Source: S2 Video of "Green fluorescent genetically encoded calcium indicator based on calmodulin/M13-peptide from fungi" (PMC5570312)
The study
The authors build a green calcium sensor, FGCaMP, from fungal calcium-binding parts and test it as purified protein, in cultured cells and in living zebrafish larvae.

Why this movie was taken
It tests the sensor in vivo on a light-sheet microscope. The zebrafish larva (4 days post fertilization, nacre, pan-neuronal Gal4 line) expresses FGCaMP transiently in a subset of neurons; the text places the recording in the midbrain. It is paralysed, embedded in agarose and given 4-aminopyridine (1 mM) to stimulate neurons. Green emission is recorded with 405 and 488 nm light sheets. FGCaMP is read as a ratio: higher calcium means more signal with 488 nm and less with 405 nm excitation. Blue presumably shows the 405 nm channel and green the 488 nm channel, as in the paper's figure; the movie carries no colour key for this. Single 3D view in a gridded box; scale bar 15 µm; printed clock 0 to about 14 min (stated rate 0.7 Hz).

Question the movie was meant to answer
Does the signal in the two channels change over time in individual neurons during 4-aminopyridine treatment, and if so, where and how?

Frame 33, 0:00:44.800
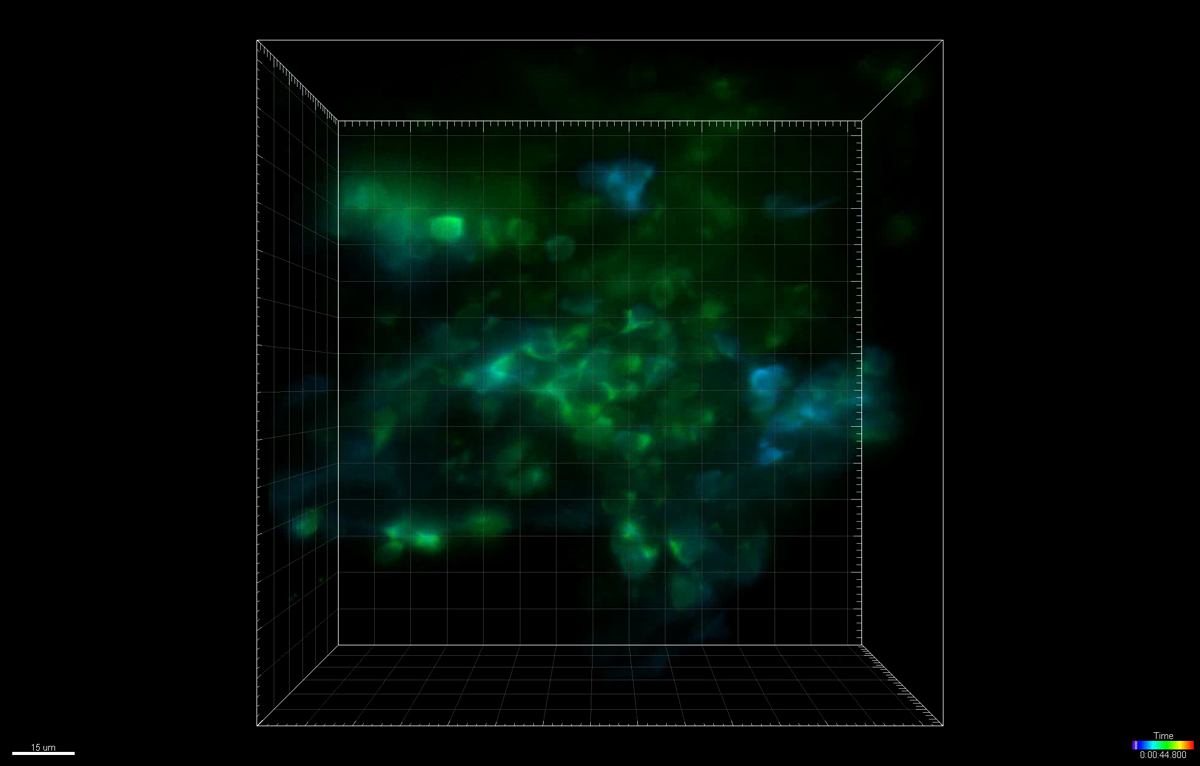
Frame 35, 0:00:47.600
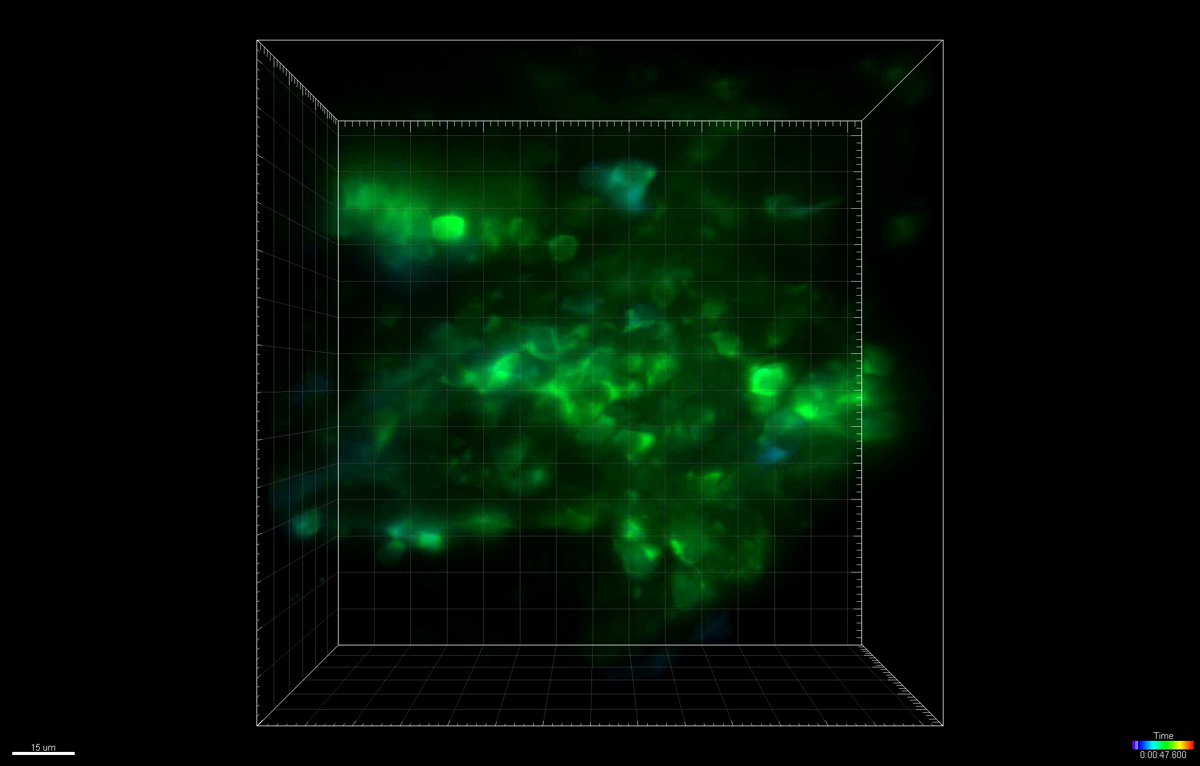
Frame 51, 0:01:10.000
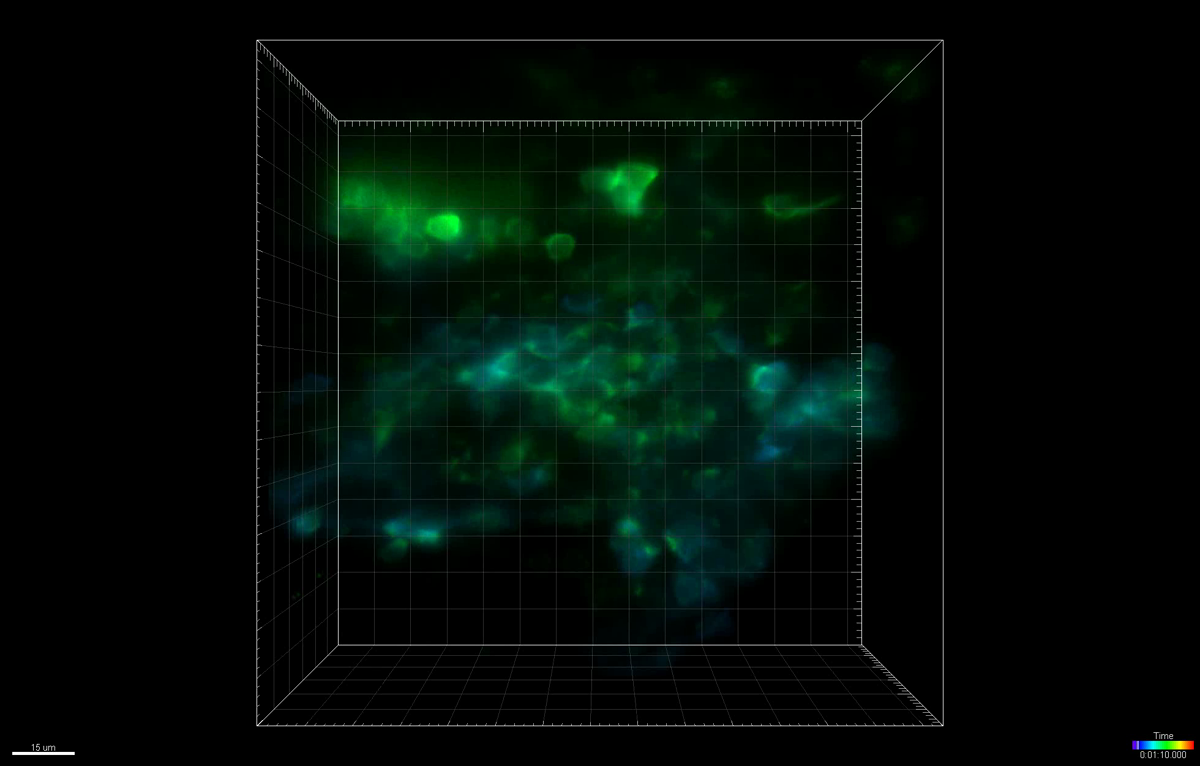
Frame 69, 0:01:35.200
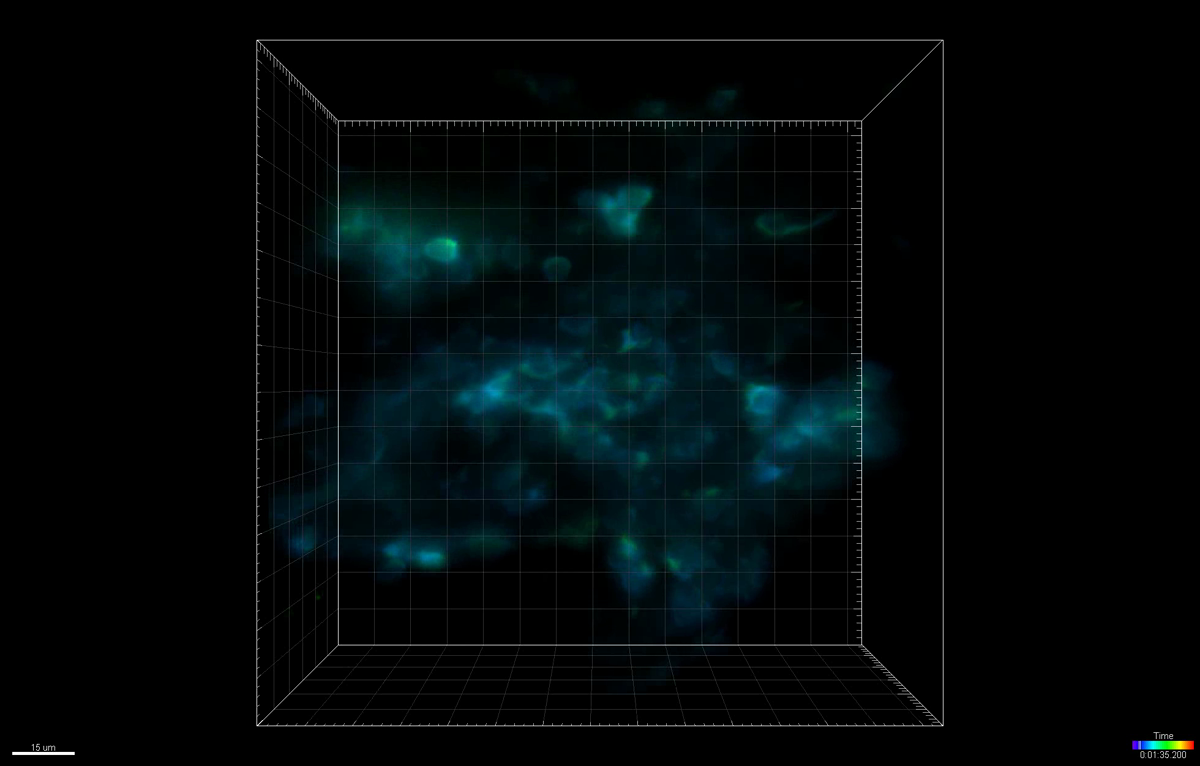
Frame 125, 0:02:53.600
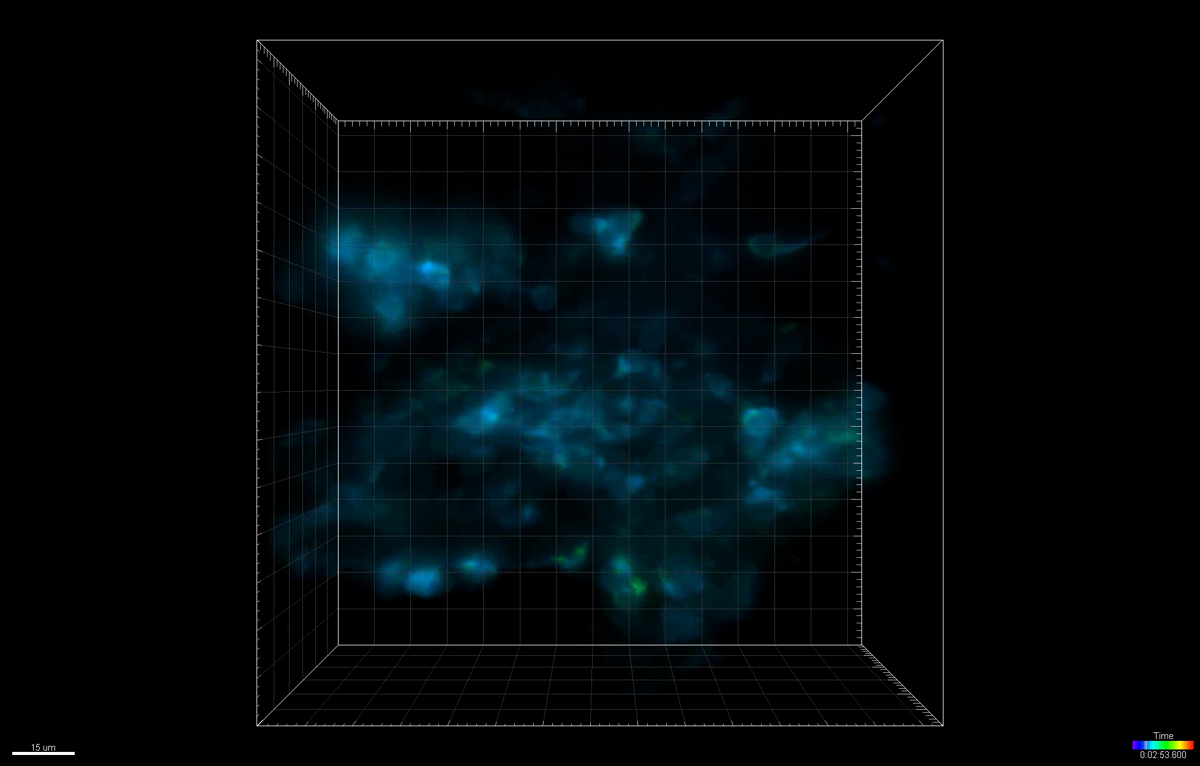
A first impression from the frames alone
The neuron that switches first in the opening wave very probably becomes the most persistent repeat firer, but its later bouts recruit almost nobody. Seen: its soma and process flip to 488 nm dominance at about 12.6 s (frame 10), and neighbouring cells, including the upper-margin patch its process points to, are high by frame 18. A cell matching it in position, shape and process flips again near frames 246, 257, 291, 390, 478 and repeatedly after 497, while most neighbours then change little. Inference: its coupling to the network may be strong at first and depressed later, through synaptic depression or inhibition. Alternatively it never drove the network and only has a low threshold under 4-aminopyridine. One cell going from apparent leader to isolated bursting is not explained by the background.

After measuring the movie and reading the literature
Early-switching neuron later fires alone, not a leader
One brain cell in one drug-stimulated fish larva makes an early large calcium switch before most of its group lights up and later fires repeatedly almost alone, but it led only one of three group rises and the four other cells tested fired just as alone late on, so nothing shows that it drove the group or lost influence over it.

No causal test is possible in this movie: the cell is never stimulated or silenced, and frames are 1.4 s apart. Whether it drove anything is therefore untested. What follows concerns one cell in one fish.

The neuron is real and single. Tracked through drift, the same soma and stalk persist from frame 1 to 599. At frame 10 its ratio jumps from 0.40 to 0.77, green rising as blue falls, as the sensor should and as defocus or bleaching would not. Most of the field rises at frame 19, 12.6 s later. The cell gives no bout in frames 61-245, then fires from 246 on, most densely after 470.

Late bouts are nearly solitary. In 8 of 11, outside recruitment is within the control range; 3 of 11 slightly exceed it. Averaging nine bouts shows an excess only near the soma, where glow and stalk cannot be separated from neighbours.

Two parts of the description fail. It was not plainly first: a flank patch switches in the same frame, 3 of 8 other sampled cells flicker in frames 2-9, and scattered patches ignite in frames 11-16. Nor is it the most persistent: D has 27 and 14 peaks in the last two windows, the target 2 and 9. Its late peaks are the largest, 8 above 0.15 after frame 470 against none in 8 of 8 others, although C had more such peaks before 470.

Strong coupling that later depresses is not supported. The cell leads 1 of 3 rises; it follows the second surge and joins the slow third rise late. In 4 of 4 other cells tested, late firing is just as isolated (median 0.3-0.7%, target 0.8%). Some measurements do point the other way: recruitment within three frames was larger at the early bouts (4.1%, 6.8%, 2.5%) than later (0-2.0%). But those bouts sit on population rises, and 246 lies beside a sample jump. I infer a burst-prone neuron under 4-AP among asynchronous neighbours; its long silence argues against a constantly low threshold. Weak local coupling or lost leadership cannot be excluded.

S1 Video shows cells active before a mass rise but no detected isolated bouts after it, 0 of 1. The source paper's text, Fig 6 and Fig O report response size and channel opposition, not order or recruitment. The nearest paper opened, PMC6424556, already describes 4-AP larvae as hyperexcitable without seizures. What is left is one cell whose bursts become more frequent while 8 of 8 sampled others slow.

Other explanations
(1) True initiator with later depression or inhibition. For: early large switch, stalk toward a patch rising 5 frames later, larger lag 0-2 recruitment at early than late bouts. Against: 1 of 3 rises led, a simultaneous flank patch and earlier flicker elsewhere, 4 of 4 other cells equally solitary late. No causal test. About 10%. (2) Weak coupling to immediate neighbours throughout. For: nine-bout average exceeds null to about 28 half-res px, 3 of 11 late bouts above control. Against: projection glow, its own stalk and jitter give the same halo; no distant partner. About 12%, can overlap with the main view. (3) Two neurons confused: under 2%. (4) Motion, focus or display artefact: frame 246 lies beside a sample jump, so its recruitment is unsafe; most bouts show opposed green and blue without a jump. Under 3% for the series. (5) Early interneuron burst as in 4-AP slices: cell type unknown, untestable here. About 5%, can overlap with 1 or the main view.

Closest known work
Nearest: PMC6424556 (opened, passages): larval zebrafish under 4-AP or PTZ down to single tectal neurons; 4-AP gives non-seizure hyperexcitability, frequent low-amplitude transients and higher single-neuron rates. Same: drug, animal, single-cell calcium. Differs: 4 mM, about 40 min after drug; no cell followed from a mass rise to isolated firing in the passages read. Left as new: only this one cell's time course. PMC11555060 (opened, passages): leader neurons in rat cortical culture; 4 of 290 sites (1.3%) initiate bursts when stimulated, with 10-98% probability; bursts change response latency. Differs: causal stimulation, culture. PMC12295800 (opened, passages): in mouse 4-AP slices interneurons fire first, then block, then pyramidal cells follow. Differs: patch recordings, 1-2 s order. PMC5529444 (opened, passages): region-level 4-AP maps in 4 dpf larvae; no single-cell order in the passages read.

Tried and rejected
Early switchers as a rule: excluding the target, tile onset rank correlates with event count in frames 60-280 (Spearman -0.41; tiles not independent), which fits early switchers being excitable, but not in 280-595 (-0.06, p=0.38), so late persistence is not an early-switcher rule. Look-alike cells rejected. No duplicate frames. Grid lines and box edge gave false events, masked; a check fractions are not fully free of them. Checks failed in part and 11 printed nothing; the registration used follows the target, so distant sites carry residual drift. Isolation was not computed for cells E-H. The movie is a rendered projection, possibly nonlinear; ratios are relative.

